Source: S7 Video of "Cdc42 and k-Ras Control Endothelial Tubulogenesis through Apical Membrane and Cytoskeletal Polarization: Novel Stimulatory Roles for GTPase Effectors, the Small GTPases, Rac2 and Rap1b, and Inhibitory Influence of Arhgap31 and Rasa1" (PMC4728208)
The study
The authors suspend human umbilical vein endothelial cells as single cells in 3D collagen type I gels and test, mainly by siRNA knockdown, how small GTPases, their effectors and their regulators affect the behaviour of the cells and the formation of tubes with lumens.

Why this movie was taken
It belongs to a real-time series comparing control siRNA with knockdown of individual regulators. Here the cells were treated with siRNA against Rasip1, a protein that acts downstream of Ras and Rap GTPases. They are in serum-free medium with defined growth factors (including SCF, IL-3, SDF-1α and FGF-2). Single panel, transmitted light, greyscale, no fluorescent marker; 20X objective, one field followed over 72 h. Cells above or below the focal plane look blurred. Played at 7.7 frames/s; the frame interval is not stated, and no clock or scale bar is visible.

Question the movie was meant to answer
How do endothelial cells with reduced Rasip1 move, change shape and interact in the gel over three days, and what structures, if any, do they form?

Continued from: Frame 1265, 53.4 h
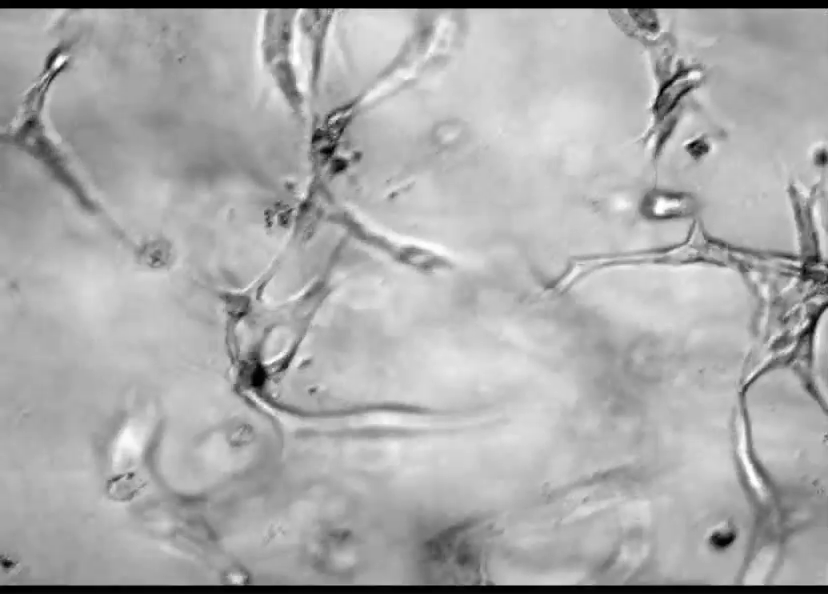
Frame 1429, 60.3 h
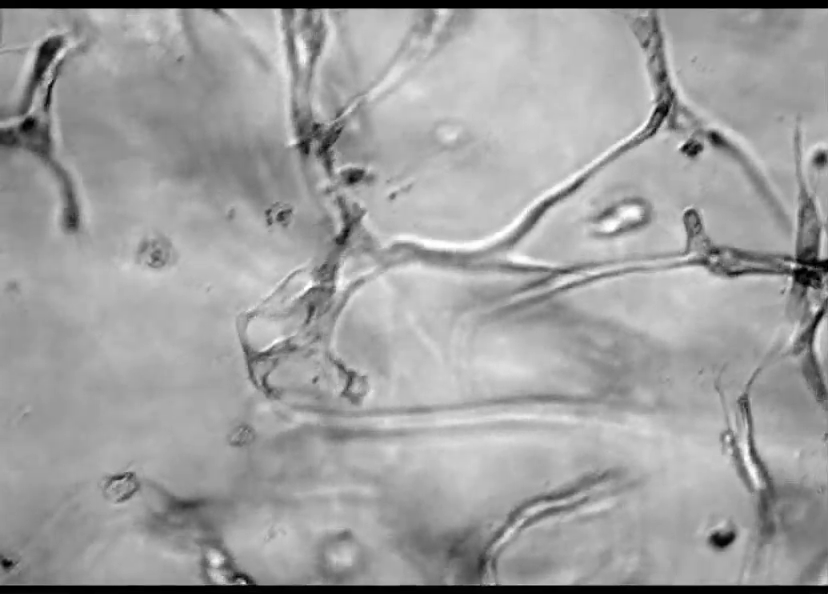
The Rasip1-depleted cells now join the central and right-hand groups into the widest network so far, so the central break-up I described at 53.4 h was partly reversible. The central side arm forks and lengthens: one branch meets or overlaps the right group's process by about 56.9 h, and the other meets, by about 57.4 h, a new arm sent out by the shortened upper-right column. Both links last to 60.3 h, though the process also runs on beneath the first one, slightly out of focus. Collagen aligned by traction probably guided the meetings.

Contact is not always secured: a thread joins the loop to the triangular cell's process at about 54.1 h, but they are apart again by 55.4 h and the cell later withdraws. The loop's dark node disperses by 58.0 h as thin cytoplasm stretches around several openings, perhaps a perforated sheet rather than a lumen.

At right, the descending arm's upper end lets go of its junction at about 55.4–56.2 h and is linked again by 57.9 h, then thins. Its lower part keeps its pale core throughout, so it remains a lumen candidate, but a short one that does not run into its neighbours. The loop's long process also has a pale core, but defocus could produce this.

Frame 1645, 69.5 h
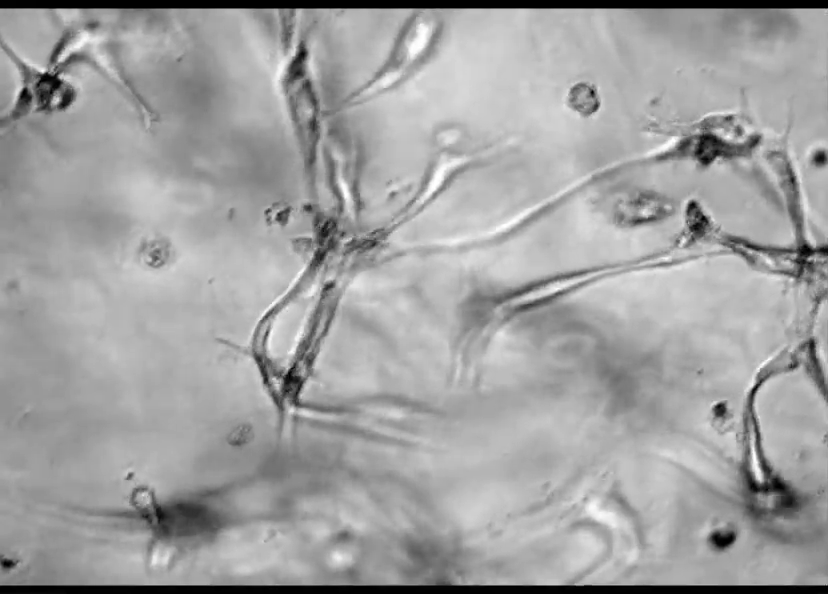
The Rasip1-depleted network is losing links again, and cell death now probably contributes. The central side arm parts from the right-hand group by 61.1 h, so that link lasted about four hours, while its arm to the upper-right column survives but thins. The strand from above shows a gap to the central node at 61.9–63.4 h and reaches it again by 64.9 h. The right junction compensates: its upward process arches over to the column's base by 63.4–64.9 h and thickens, though the join looks doubtful by 69.5 h as the column loses its upper stem and compacts.

An isolated bright cell elongates until 64.9 h, then turns granular by 66.4 h and stays so, probably dying. A small migrating spindle becomes granular at 68.2 h and is round by 69.0 h, which could be temporary.

The perforated sheet draws into one strand by 63.4 h, then a side arm separates to frame a new opening, confirming remodelling around gel rather than a lumen. The long pale-cored process parts from the loop, and its far portion swings to the foot of the descending arm by about 66 h before fading largely out of focus, so it moved rather than dissolved. The descending arm itself keeps its narrow pale core, which is now long-lasting; whether it is a lumen or refraction cannot be told, and it has not widened.

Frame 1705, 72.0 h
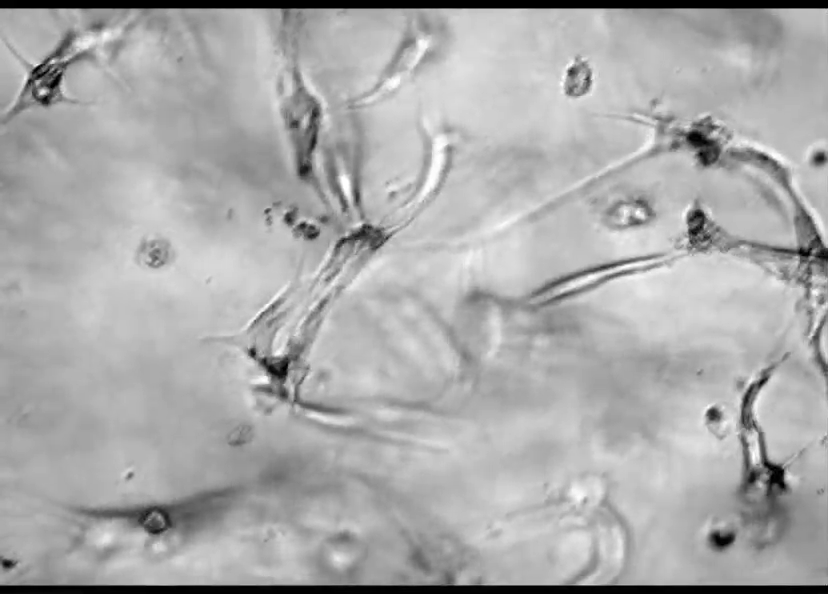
The Rasip1-depleted cells end the three days still motile but joined mostly by thin, changing links. The cell above the central node retracts its lower tip by about 70.3 h, then re-extends and touches the node by 71.6 h, its body following to leave a thinner tether by 72.0 h. The node shifts sideways as dark fragments separate beside it, probably shed or dying material. Its arm to the upper-right column thins to a thread, while the new branch loses its fork and becomes blunt.

At right, the arch to the column thickens and looks continuous, so the join I doubted at 69.5 h has held or re-formed. The descending arm, however, is almost detached from its junction, although its lower part still holds the short pale core it has carried for about a day. The rounded small cell puts out a brief spike by 71.2 h but stays round.

Overall, protrusion and contact persist, but no wide or continuous lumen is visible; one narrow, isolated pale core is the only lasting candidate. Unrestrained RhoA contractility could explain this, but neither RhoA activity nor a control is shown.

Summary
Human endothelial cells build tubes by polarising, pulling and tunnelling through collagen, joining neighbours and, normally, merging vacuoles into a lumen. With Rasip1 reduced, the first steps proceeded. Mostly rounded cells at 0.0 h sent out processes by 8.1 h, joined into cords by 11.3 h and built a long end-to-end cord by 18.3 h. Maintenance was weaker. Links thinned to threads, parted and re-formed; the right-hand cord thinned at 28.4 h, recovered, then lost its horizontal arm by 45.0 h as the central group became interconnected. That group came apart by 53.4 h, yet joined the right-hand group by 56.9 h in the widest network, which began losing links by 61.1 h. At 72.0 h few cells lay in focus, joined mostly by slender strands. Most pale compartments vanished within hours, the sharpest swelling and collapsing within about an hour (40.4–41.7 h); one narrow pale core lasted about a day without widening. Excess RhoA-driven contractility could explain this, since Rasip1 restrains RhoA through Arhgap29 in other endothelium (PMC8380458), but it was not measured. Some cells probably died, chiefly after 65 h.

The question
Rasip1-depleted cells remain motile, extend long processes and connect, but form slender, repeatedly remodelled cords and partial networks rather than wide tubes. The movie answers clearly for movement, shape and contact: compare rounded cells at 0.0 h with the cord at 18.3 h, the network at 45.0 h and the thin links at 72.0 h. It answers only partly for lumens. The descending arm's pale core, about a quarter of a rounded cell's width, persists from about 45.5 h to 72.0 h, but stays short and isolated, and transmitted light cannot separate a lumen from refraction or flattened cells. In two control siRNA movies of the same series, multicellular trunks reach roughly twice a rounded cell's width, so broad tubes are what is missing here. Control cells also break and remake thin links, so link turnover alone is not specific to Rasip1. With one field per condition and no knockdown measurement in the movie, the comparison is suggestive only.

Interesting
1. Cells often thin a link to a thread, then compact and later re-extend (19.8–25.7 h; 42.8–53.4 h). Tension may exceed junction or adhesion strength. The pattern is clear, the cause uncertain, and controls show some of it. Image VE-cadherin and a RhoA sensor, and test whether ROCK or myosin inhibition prolongs contacts in knockdown and control cells.

2. A sharp compartment grows about 2.5-fold in half an hour, then collapses by 41.7 h. A vacuole or early lumen may form but fail to connect or persist; in zebrafish rasip1 mutants, local luminal pockets fail to join a continuous lumen (PMC8380458). The event is clear, its identity less so. Follow fluorescent dextran uptake with membrane and nuclear labels by confocal microscopy, and restore siRNA-resistant Rasip1.

3. A cell body leaves a faint trail at left by 47.8 h, and the triangular cell extends back along it by 53.4 h. It may reuse a proteolysed tunnel, aligned fibres or a residual tether. The return is visible, but the guide is a guess. Image collagen by reflection or second-harmonic microscopy with a membrane label, and block MT1-MMP after the first extension: re-entry should continue if a tunnel suffices.

